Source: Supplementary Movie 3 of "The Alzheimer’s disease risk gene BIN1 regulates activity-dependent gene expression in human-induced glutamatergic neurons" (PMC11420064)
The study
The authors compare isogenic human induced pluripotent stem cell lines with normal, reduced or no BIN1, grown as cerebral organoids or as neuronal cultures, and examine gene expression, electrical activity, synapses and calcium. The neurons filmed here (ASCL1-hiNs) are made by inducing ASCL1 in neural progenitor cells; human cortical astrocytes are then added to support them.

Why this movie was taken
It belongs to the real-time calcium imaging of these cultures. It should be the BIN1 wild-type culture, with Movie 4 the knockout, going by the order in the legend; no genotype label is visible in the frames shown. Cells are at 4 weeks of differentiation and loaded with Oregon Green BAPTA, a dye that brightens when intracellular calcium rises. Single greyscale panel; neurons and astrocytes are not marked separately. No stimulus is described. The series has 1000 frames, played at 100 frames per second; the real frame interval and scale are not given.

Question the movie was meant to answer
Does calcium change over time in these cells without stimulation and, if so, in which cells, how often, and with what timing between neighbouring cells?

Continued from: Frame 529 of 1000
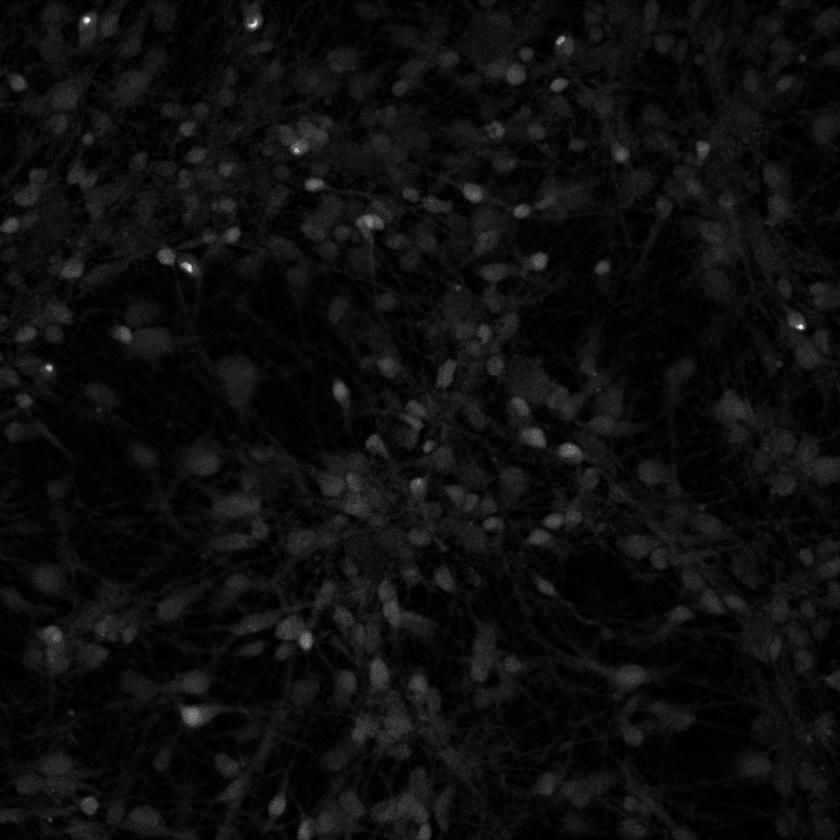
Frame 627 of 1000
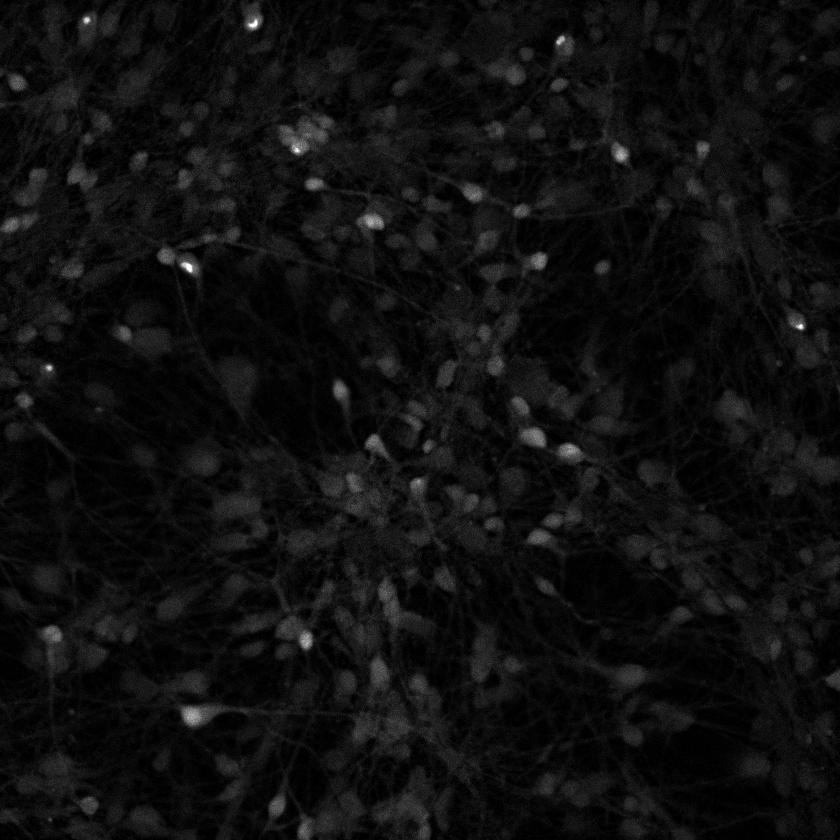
The network has ignited for a sixth time, about 127 frames after the fifth event, which keeps the 155-frame pause as the longest so far. Most cells' calcium falls or holds until the broad rise between 619 and 627. The right-hand neuron of the central pair is an exception: it climbs from about frame 570 to its full burst level and stays high until about 600, without recruiting the rest. The lower-left neuron and its process fire near 573 and again near 607, and an upper-right soma rises briefly near 609. These events end before the burst, so even strong firing by one neuron is not enough to ignite the network. This favours recruitment that depends on how far the whole circuit has recovered over command by one fixed leader.

Participation again differs within one cluster. The left-hand neuron of the upper-left group fires, lighting its branch and the oblique fibre, whereas the right-hand neuron and its branch stay dark throughout. The tapering neuron below the upper clump joins, and the neighbour with the descending process sits this burst out. The fibres linking upper somata light up, probably as spikes invade them. The large, dim cells remain steady.

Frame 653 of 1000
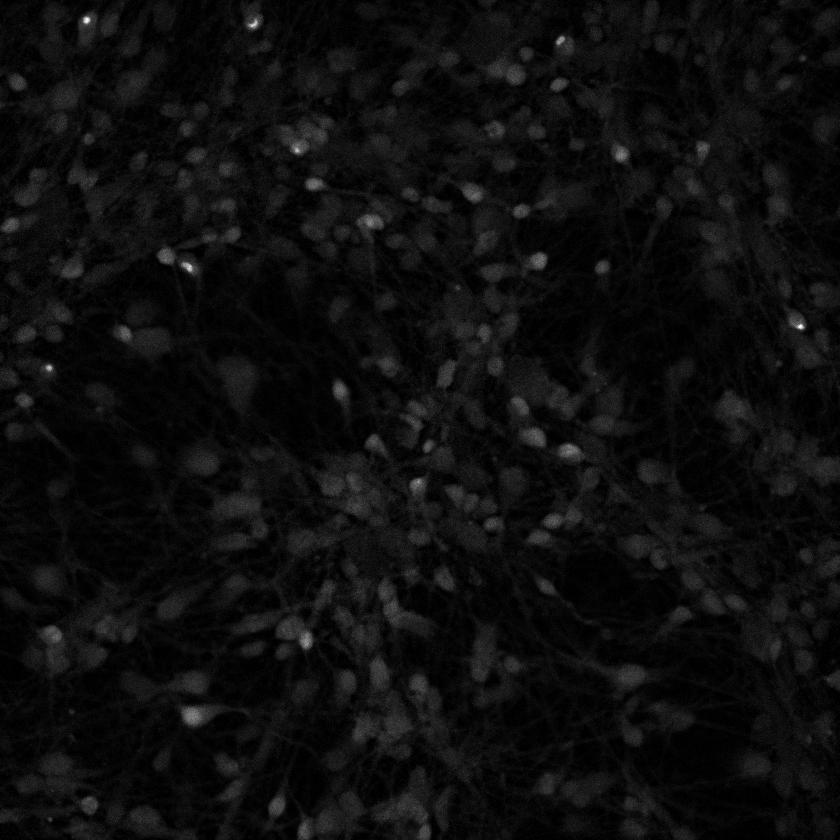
The network's sixth collective event is ending, and its participants, probably neurons, are clearing calcium over about the same span as before. Somata in the upper clump and the central pair dim gradually. The lower-left neuron's long process fades first, largely lost by about frame 640, while the oblique fibre stays lit until about 645. The left-hand soma of the upper-left group, from which that fibre runs, does not peak until about 640, some 12 frames after the whole-field peak, and is still half-raised near 660. Such unequal fading probably reflects differences in fibre calibre, pump capacity and when each cell stops firing; here the long-lasting fibre and late soma together favour prolonged firing by this one neuron.

The neuron with the descending process stays silent through the decline, so it neither joined this burst nor fired after it. Late firing of the kind seen after the third event is therefore not a regular consequence of missing a burst.

The large, dim cells remain steady, with no astrocyte response apparent.

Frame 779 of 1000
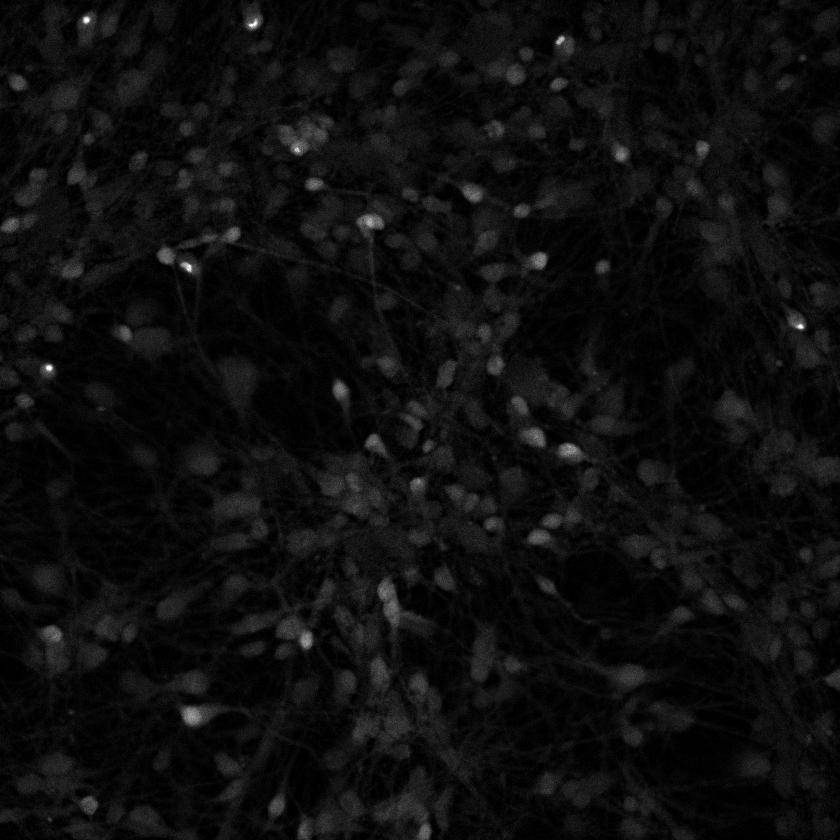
The network has fired for a seventh time, about 142 frames after the sixth event, its second-longest pause. The broad rise begins near frame 761 and peaks near 769 in the upper somata, the central pair, the isolated tapering neuron and the lower-centre cells, probably neurons; by 779 most of them are already dimming.

This pause also contained local firing. From about frame 705 to 727 the left-hand neuron of the upper-left group fires alone at burst strength, lighting its branch and the oblique fibre, without a culture-wide burst. In the other long pause it was the group's right-hand neuron that fired, so the two cases are different cells and share no obvious cause. The lower-left neuron fires near 677 and 731, and cells of the upper clump rise in steps from about 737 to 757, just before the burst. Perhaps partial firing leaves synapses depressed and delays the next burst, but single neurons fired during the shorter pauses too.

The neuron with the descending process below the upper clump joins this burst, as in the first and fifth events. The large, dim cells remain steady.

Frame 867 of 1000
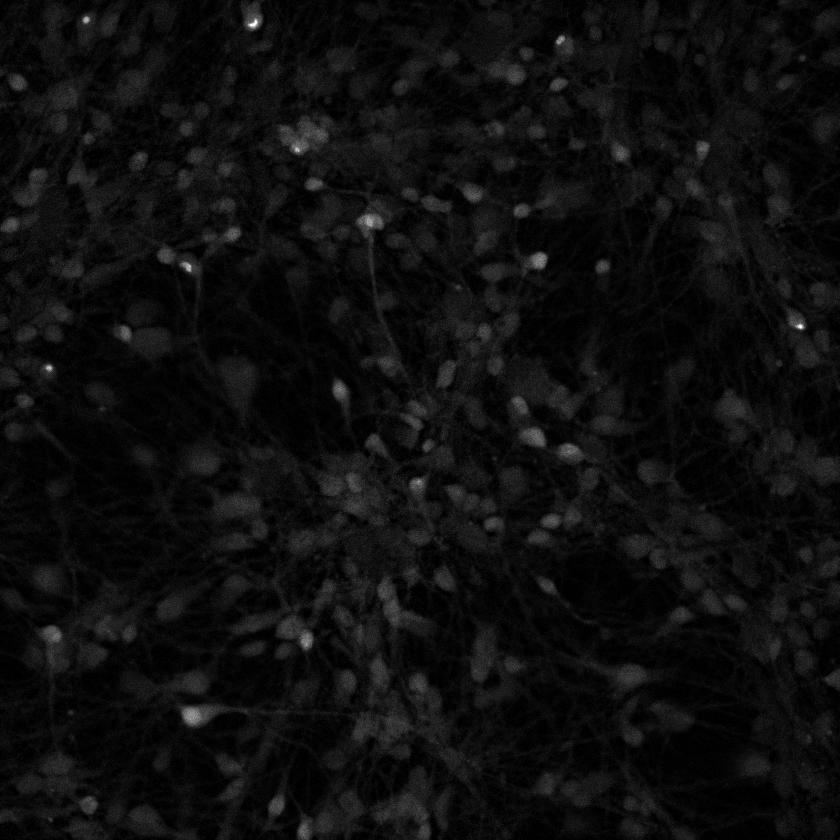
The network has cleared its seventh burst and is active again, about 100 frames after that burst began, but whether this is a full eighth event is not yet clear. Participants, probably neurons, dim by about frames 794 to 808, and the descending process below the upper clump fades along its near and far parts together by about 785. Single neurons then fire alone: the lower-left neuron near frame 823, and the right-hand neuron of the central pair from about 830 to 852, at its full burst level, without recruiting the culture. An upper-central soma follows at about 860.

By frame 867 calcium is rising together in the descending process and its soma, in the lower-left neuron's long process, and in some upper somata and their linking fibre. The oblique fibre stays dark, and of the upper-left branches only that of the right-hand neuron is lit. In the central pair the left neuron brightens while the right one is still low after its own recent event. Recruitment may be just starting, or synapses still depressed after the last burst may confine it to a subset. Different branches lighting on different occasions shows that participation is not all-or-none. The large, dim cells remain steady.

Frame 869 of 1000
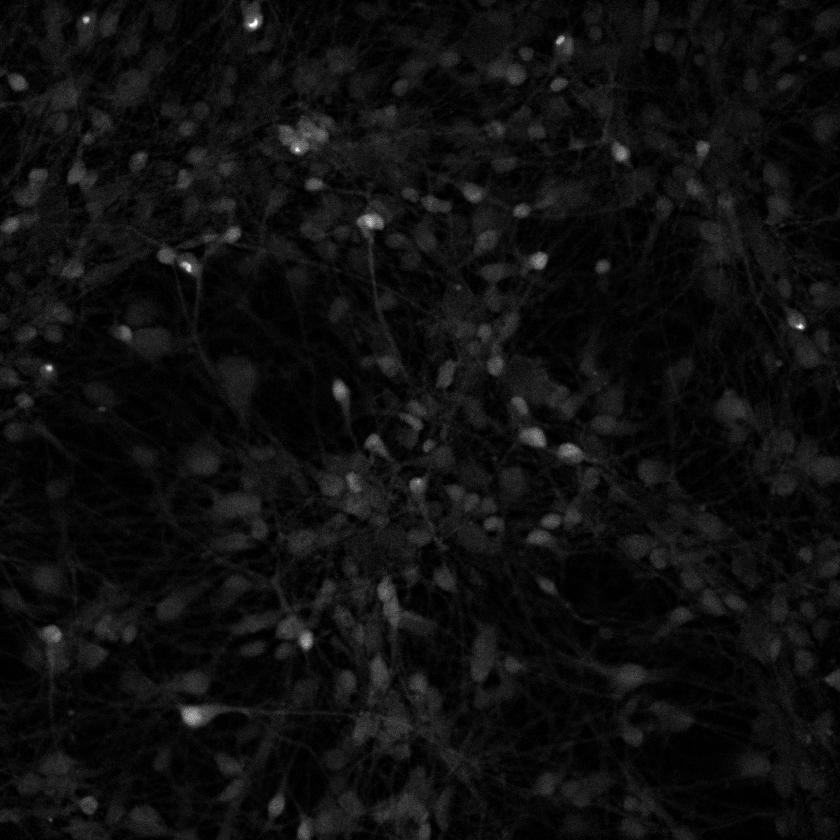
The activity seen at frame 867 has become the network's eighth collective event, about 102 frames after the seventh. Recruitment is quick: from 867 to 869 the oblique fibre and both upper-left branches light, and somata brighten clearly in the upper clump, the central pair, the upper-left group and the lower-centre cells. The partial picture two frames earlier was therefore this burst about half-way through its rise.

The order is visible across a few frames. The lower-left neuron's process and the descending process below the upper clump reach half their rise near 863 to 864, the right-hand upper-left branch near 866, and most somata near 868, with the great majority of active cells falling between 866 and 870. Spikes spreading through recurrent synapses could produce such a step. Part of the lead of the processes may be physical, since thin neurites fill with calcium faster than somata, but differences between neurites show that some neurons really start earlier.

Cells that take no part look equally sharp before and after the step, so this is a calcium rise and not a change of focus. The large, dim cells remain steady.

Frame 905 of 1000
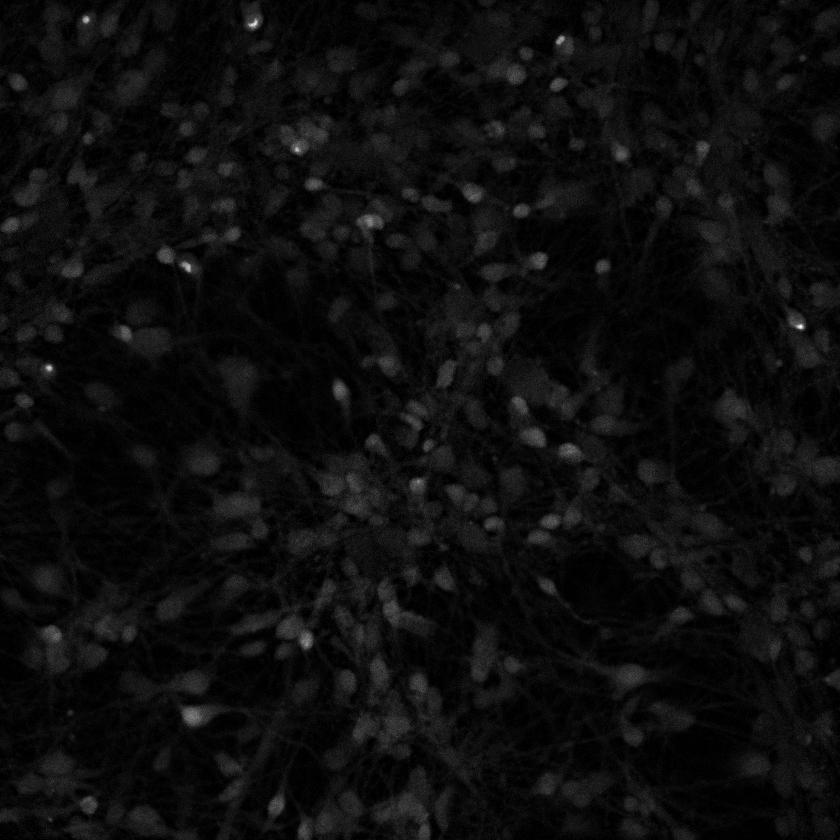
The network's eighth collective event is now ending, and its smooth decline matches the earlier bursts in form but comes sooner. Active somata stay above half their peak for about 13 frames, against 15 to 17 in the seven bursts before. Firing may have stopped earlier, perhaps because synapses had recovered less fully after a fairly short pause, although the second burst followed a shorter pause and was not brief. The whole-field signal peaks near frame 871, and the participants, probably neurons, then dim gradually through 905.

The oblique fibre is clearest near 875 and largely lost by 887, along with the lower-left neuron's long process. The upper-left branches persist only as faint stretches near their somata. The descending process below the upper clump fades to its resting level by about 885, so the neuron that owns it follows the shared timing here, as in the first, fifth and seventh events. It appears either to join a burst fully or to stay out of it.

The large, dim cells remain steady, with no delayed astrocyte response apparent.

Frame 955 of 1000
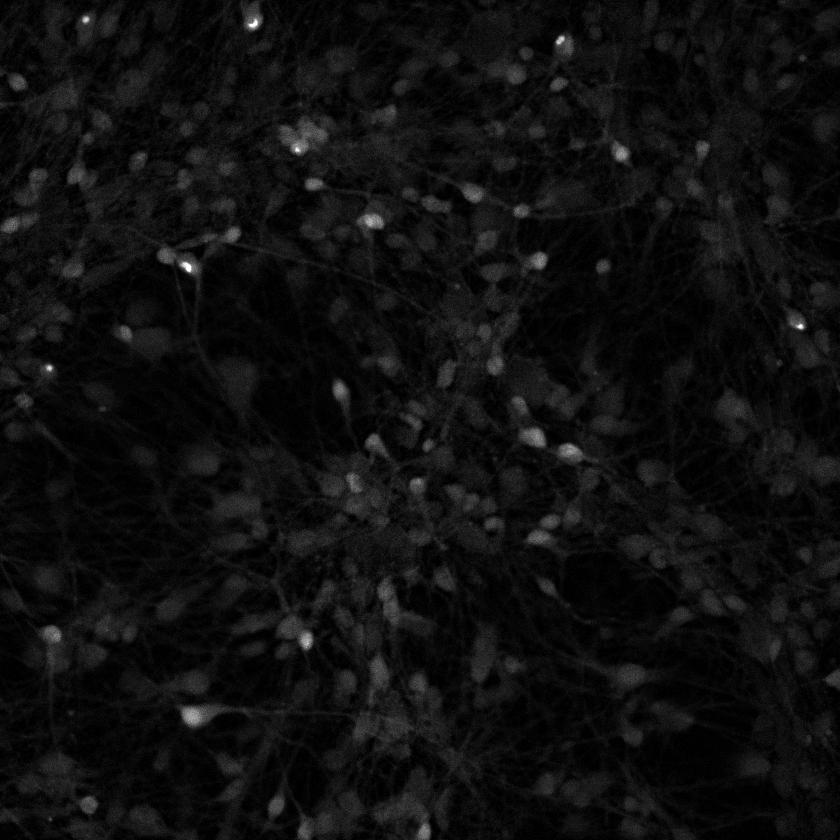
The network has ignited for a ninth time, about 85 frames after the eighth event, its shortest interval so far. The two latest gaps, about 102 and 85 frames, are both short, but the first was only 94, so faster recovery of recurrent excitation cannot be inferred.

Before this burst, the right-hand neuron of the central pair again fires alone at close to its full burst level, from about frame 905 to 930, with the left neuron rising briefly near 911. The lower-left neuron and its process fire near 931 and climb again from about 941. Calcium then rises widely between 949 and 955, in the upper clump, both central-pair neurons, the isolated tapering neuron and the smaller tapering cell below it. The oblique fibre, both upper-left branches and the fibres linking upper somata light up too, probably as spikes invade them.

The tapering neuron below the upper clump brightens, but the descending process beside it stays at its resting level, so that second neuron sits this burst out. Many other compact cells stay flat. The large, dim cells remain steady, giving no sign of an astrocyte trigger.

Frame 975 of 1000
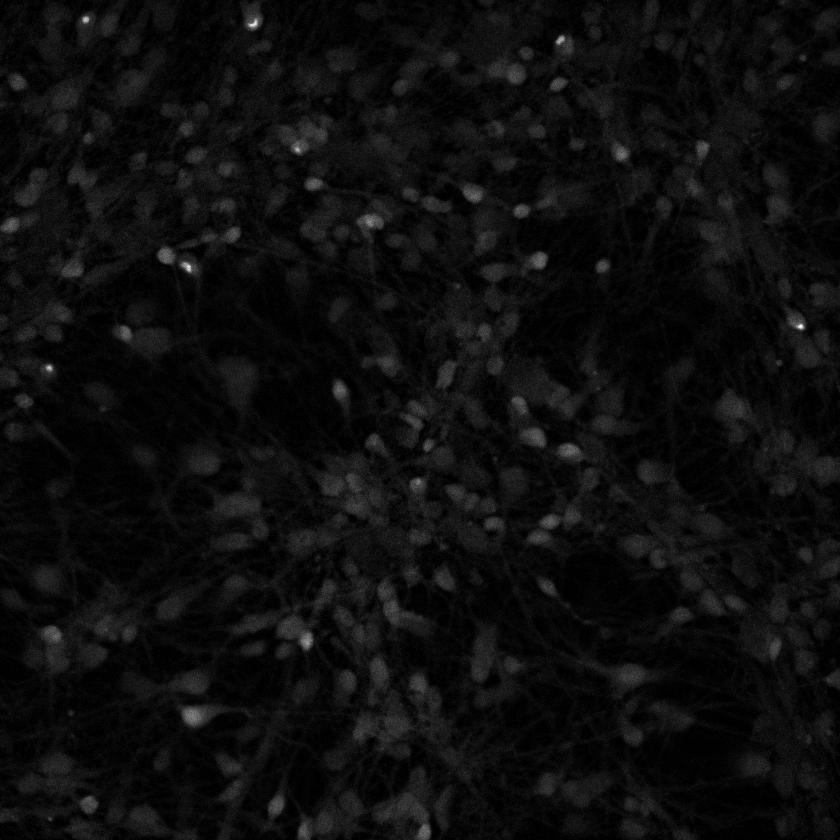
The network's ninth collective event is winding down, and like the eighth it ends sooner than the earlier bursts: active somata stay above half their peak for about 13 frames. Firing has probably stopped or thinned out in most cells, and clearance now sets the pace. Somata in the upper clump, both central-pair neurons and the isolated tapering neuron dim gradually from about frame 958 to 975. Most fine processes fade sooner: the tapering neuron's tail shortens toward its soma, and the lower-left neuron's long process keeps only a faint stretch near the soma.

One neuron fires a second time. The oblique fibre dims to about half by 963, lights again to nearly its first strength by 969 and is fading at 975, and the left-hand upper-left soma and branch follow the same double course. The rest of the culture does not respond, so this is probably a second volley of spikes in that neuron alone, the same one that often outlasts its neighbours.

The descending process below the upper clump stays at its resting level, standing out only as the surrounding neurites dim. The large, dim cells remain steady, with no delayed astrocyte response apparent so far.

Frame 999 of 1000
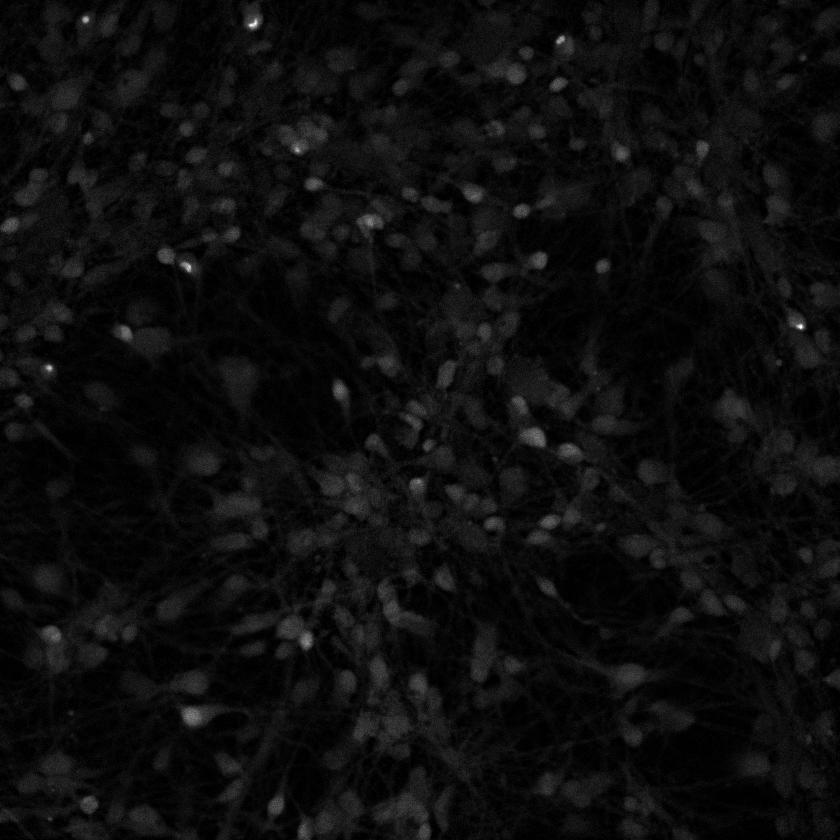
The network spends this last interval mostly between bursts, clearing calcium after its ninth collective event, and no tenth begins before the recording ends. The upper-left somata and the fibre linking them dim, while the branches below them fade almost completely. The descending process below the upper clump is faintly visible throughout at its resting level, since its neuron took no part in the last burst.

Single neurons still fire. The lower-left neuron and its process brighten near frame 989, and the left-hand neuron of the central pair, with its fine neurites, rises from about 995 and is still brightening at 999, while the right-hand one stays level. Both active cells have fired alone in earlier pauses, so this late activity does not show whether others will follow.

Overall, a subset of compact cells, probably neurons, fired together nine times without a described stimulus, about 85 to 155 frames apart. Recurrent excitation followed by recovery would explain this rhythm. The large, dim cells never showed a clear response, but unmarked or slow astrocyte signals could have been missed.

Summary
This four-week culture behaves as a spontaneously bursting network. A subset of compact cells, probably neurons, repeatedly raises calcium together, presumably because recurrent synapses spread firing and spikes open voltage-gated calcium channels in somata and processes. Nine collective events appear, peaking near frames 31, 125, 241, 395, 501, 627, 769, 871 and 955, about 85 to 155 frames apart. Each rise takes roughly 6 to 10 frames. Calcium then falls nearly to baseline in about 20 to 28 frames, or 18 after the last two, as firing presumably stops and pumps and exchangers clear calcium; most fine neurites lose signal before somata. Synaptic depression or potassium currents could set the pauses; in models, coupled oscillatory neurons with spike-driven adaptation also burst together (PMC5808224).

The same cells recur: roughly 70 of some 470 bright bodies join a typical burst. Participation still varies, and several neurons also fire alone between bursts. By frame 999 most cells look much as they did at frame 1, so the culture showed no obvious lasting calcium overload. Large, dim cells, possibly astrocytes, showed no clear change.

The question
Largely answered for this field. Calcium clearly changes with no stimulus described: compare frames 1, 529 and 999 with 241 and 869. Active cells are mostly compact and process-bearing, hence probably neurons, but no marker confirms this. Within a burst, most active cells reach half their rise within about 3 to 5 frames of each other. Their order is only partly repeatable, and no single leader is evident.

The whole-field signal shows nine full events and one small partial one near frame 330. The last two bursts are shorter, about 13 frames at half height against 15 to 17. Without the frame interval, rate in seconds is unknown. The companion calcium recording, presumably the knockout, shows twelve such bursts in as many frames, but one field per line cannot establish an effect of BIN1.

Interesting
1. The descending process below the upper clump very probably belongs to a second neuron overlapping the tapering one. It joins the first, fifth, seventh and eighth bursts, sits out the second, fourth, sixth and ninth, and fires late and alone after the third, while the tapering soma joins all nine. The timing is secure, the identity fairly so; a separately gated compartment of one cell remains possible. Filling single cells, or imaging in depth, would test it.

2. Some neurons fire strongly without igniting the network. The right-hand central neuron reaches about burst level alone near frames 335, 589, 841 and 919, and the lower-left neuron fires in every pause. The upper-left group's right neuron fires alone near 351 and its left neuron near 713. Solo firing in short and long pauses alike argues against it simply delaying the next burst. The network may respond only once enough synapses have recovered. Stimulating one such cell at different times after a burst would test this.

3. Most compact cells stay flat while others burst. They could be unconnected, immature, inhibited, poorly loaded or not neurons. Staining the same field for neuronal, astrocyte and inhibitory markers, and blocking GABA-A receptors, would separate these.

